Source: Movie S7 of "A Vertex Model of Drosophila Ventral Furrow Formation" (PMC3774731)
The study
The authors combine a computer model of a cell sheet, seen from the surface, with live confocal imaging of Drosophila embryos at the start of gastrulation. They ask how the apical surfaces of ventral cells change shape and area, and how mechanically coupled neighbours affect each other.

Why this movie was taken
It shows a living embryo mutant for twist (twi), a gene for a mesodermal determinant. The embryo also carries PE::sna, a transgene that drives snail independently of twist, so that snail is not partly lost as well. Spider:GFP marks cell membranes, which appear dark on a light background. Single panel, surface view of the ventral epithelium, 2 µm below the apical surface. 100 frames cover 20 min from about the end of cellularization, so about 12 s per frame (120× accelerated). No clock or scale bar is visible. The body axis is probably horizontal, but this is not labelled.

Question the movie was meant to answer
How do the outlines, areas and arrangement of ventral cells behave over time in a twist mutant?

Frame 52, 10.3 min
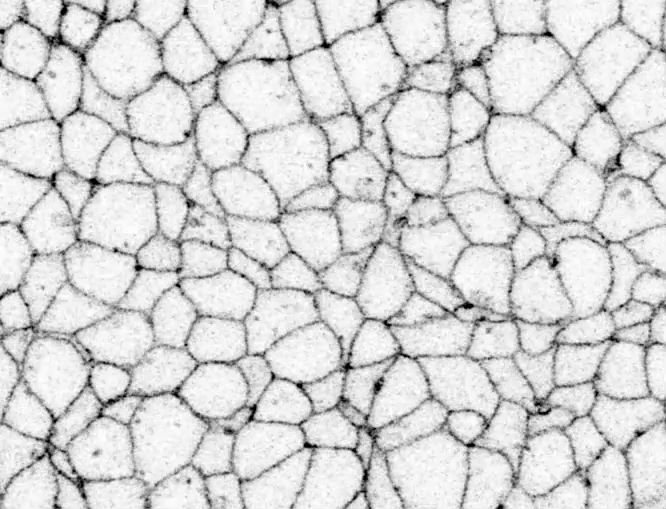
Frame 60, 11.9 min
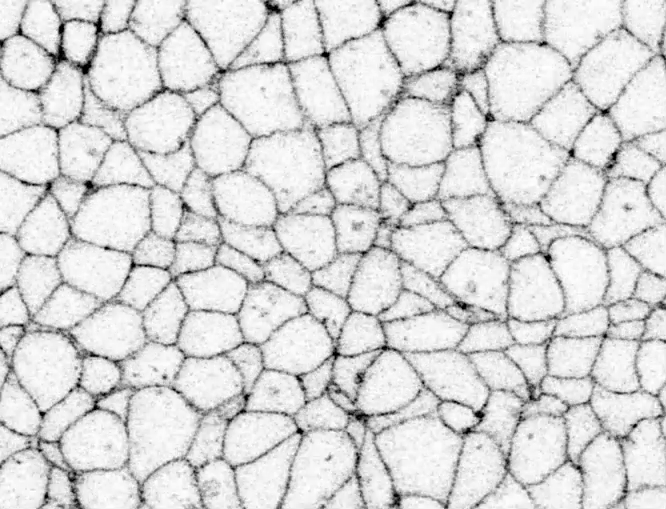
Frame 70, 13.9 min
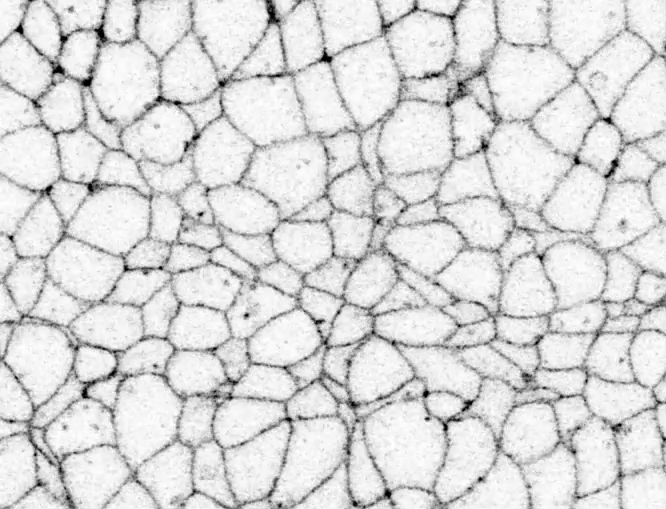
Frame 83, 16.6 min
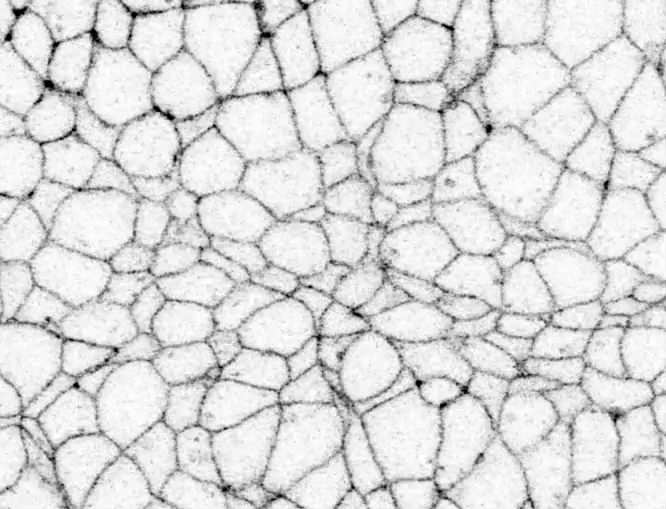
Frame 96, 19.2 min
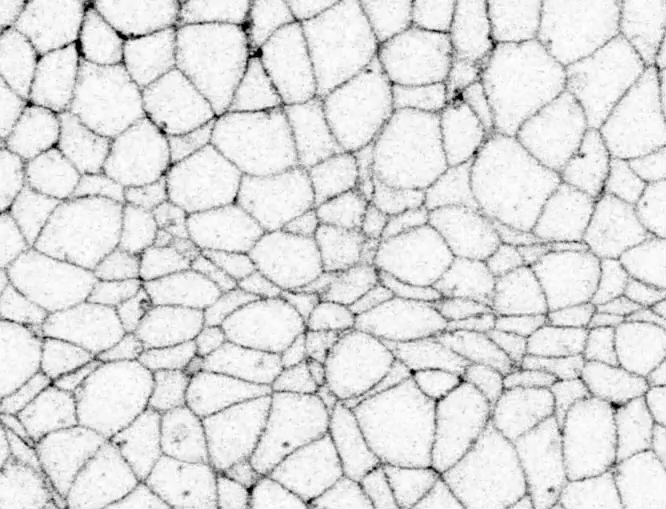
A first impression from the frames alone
Flank cells appear drawn out across the axis toward the middle zone. While middle cells elongate along the probable body axis, several cells beside them seem to elongate at right angles. Squarish cells on the upper flank become tall parallel strips, and large cells on the lower flank become tall and fan toward the middle. Flank cells pushing inward would be expected to be compressed in this direction, whereas cells pulled by a contracting middle should be stretched. This orientation flip therefore favours residual pulling by the middle zone, a choice the notes left open. The cells were judged by eye, and partly new cells enter at the edges.

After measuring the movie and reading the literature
Cells beside mutant midline show no net stretch
In one fly embryo lacking twist, cells beside the narrowing middle zone look tall late in the movie, but of 40 tracked cells as many lost as gained elongation towards the midline (15 each), and most cells that came into view were already tall.

First, what could not be tested: no cut at the boundary, no wider field and no second twi embryo exist here, so no force was measured. The one test that could be run, whether flank cells lengthen, came out against the claim.

The first reader saw cells beside the narrowing middle zone of a twi PE::sna embryo become tall across the axis, and read this as pulling by the middle. The late contrast is real: middle cells are axis-long (ln height/width to -0.53) and some outer bands are slightly tall. But the top bands were already tall at frame 1.

Of 40 flank cells followed in frames 50-100, 14 gained and 14 lost more than 5% in height; 15 gained and 15 lost aspect ratio. The upper 28 changed height by 1.02 [0.96, 1.13], the lower 12 by 0.96 [0.90, 1.05], while middle cells shortened to about 0.7. Of cells that came into view after frame 26, 24 of 31 were already tall. Of the square cells, 35 and 39 lost height and 37 barely changed. Height gains in upper cells follow area gains (r=0.90), so many dilate.

Some measurements go the other way. All four upper cells followed through the whole movie gained 6-45% in height, and cells 26 and 18 lengthened. In the outermost nine upper cells, aspect ratio rose in four and fell in one, though p=0.43 for height. The method detects an added 10% stretch but misses 5%. Wild type differs in aspect-ratio change (p=0.004) but not in height alone (p=0.16), one embryo each. A small stretch at the outer edge, or before cells enter, remains possible.

The pulling reading is therefore not supported by this movie; pushing is not shown either. The paper states that constriction in twi spreads over a wider domain, so these cells may not be a passive flank. Its first twi model, with a fixed boundary, makes outer rows tall; its modified model with a wider contractile zone does not, like the embryo. Fig 5A plots an unconstricted cell becoming axis-long.

The nearest published work, PMC11081494, tracked ectoderm in six twist embryos and found stretching across the axis 'virtually abolished'. What is left as new is only a similar null result for 40 cells nearer the midline in one embryo. I score it low.

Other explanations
1. Pull by the middle stretches only the outermost cells, mostly out of view (about 15%). For: 4 of 4 long-followed upper cells lengthened, 4 up against 1 down in the outermost 9; model S8 makes outer rows tall, ln(h/w) 0 -> about 0.2. Against: p=0.43 in the outermost 9, gains mostly dilation, lower flank shows none.
2. Flank pushing in and compressing cells (about 5% as the main cause). For: lower flank strain mostly compressive; lateral tissue moves ventrally in sna twi embryos. Against: upper flank not compressed as a group.
3. Wide contractile domain: the whole field narrows, no passive flank is in view. Compatible with the best explanation; model S9, built this way, has no tall outer rows (ln(h/w) -0.11 to -0.14 in outer rows, one row +0.05).
4. Surface curvature or imaging depth changes apparent height by a few percent (inference, not measurable here).
5. Tracking error: affects cells 22 and 30; contours otherwise follow membranes.

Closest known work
Nearest: PMC11081494 (opened, passages). Tracked ectoderm in 4 wild-type and 6 twist embryos: wild-type cells stretch across the axis under the mesoderm's pull; in twist this is 'virtually abolished'. Same: no net stretch in twist. Differs: ectoderm rather than the near-midline flank, no PE::sna. What is left as new: only that 40 near-midline cells of one twi PE::sna embryo behave alike.
PMC4846315 (opened, passages): wild-type peripheral mesoderm elongates toward constricting cells; sna twi lateral tissue still moves ventrally, less far.
PMC9081377 (opened, passages): role of the lateral ectoderm; no twi flank shapes in the passages read.
PMC9187723, PMC8284804, PMC7403717: abstracts only, not opened.

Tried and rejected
Strip phase correlation gave lower speeds but the same inward pattern; flow was used for strain. The lower-flank affine fit (n=8, 0.48) was discarded as too few cells. Correction: in my first report I put the n=3 top band (x1.17) down to bad tracking; a check shows that only cell 22 is bad and cell 26 really lengthened. Also withdrawn: that the mismatch with model S8 is an open puzzle, since S9 removes it and the S8 boundary is fixed. Flank boundaries at 180, 210 and 240 px and longer tracks gave the same null medians with wider intervals. Membrane contrast falls over time, but contours still fit.

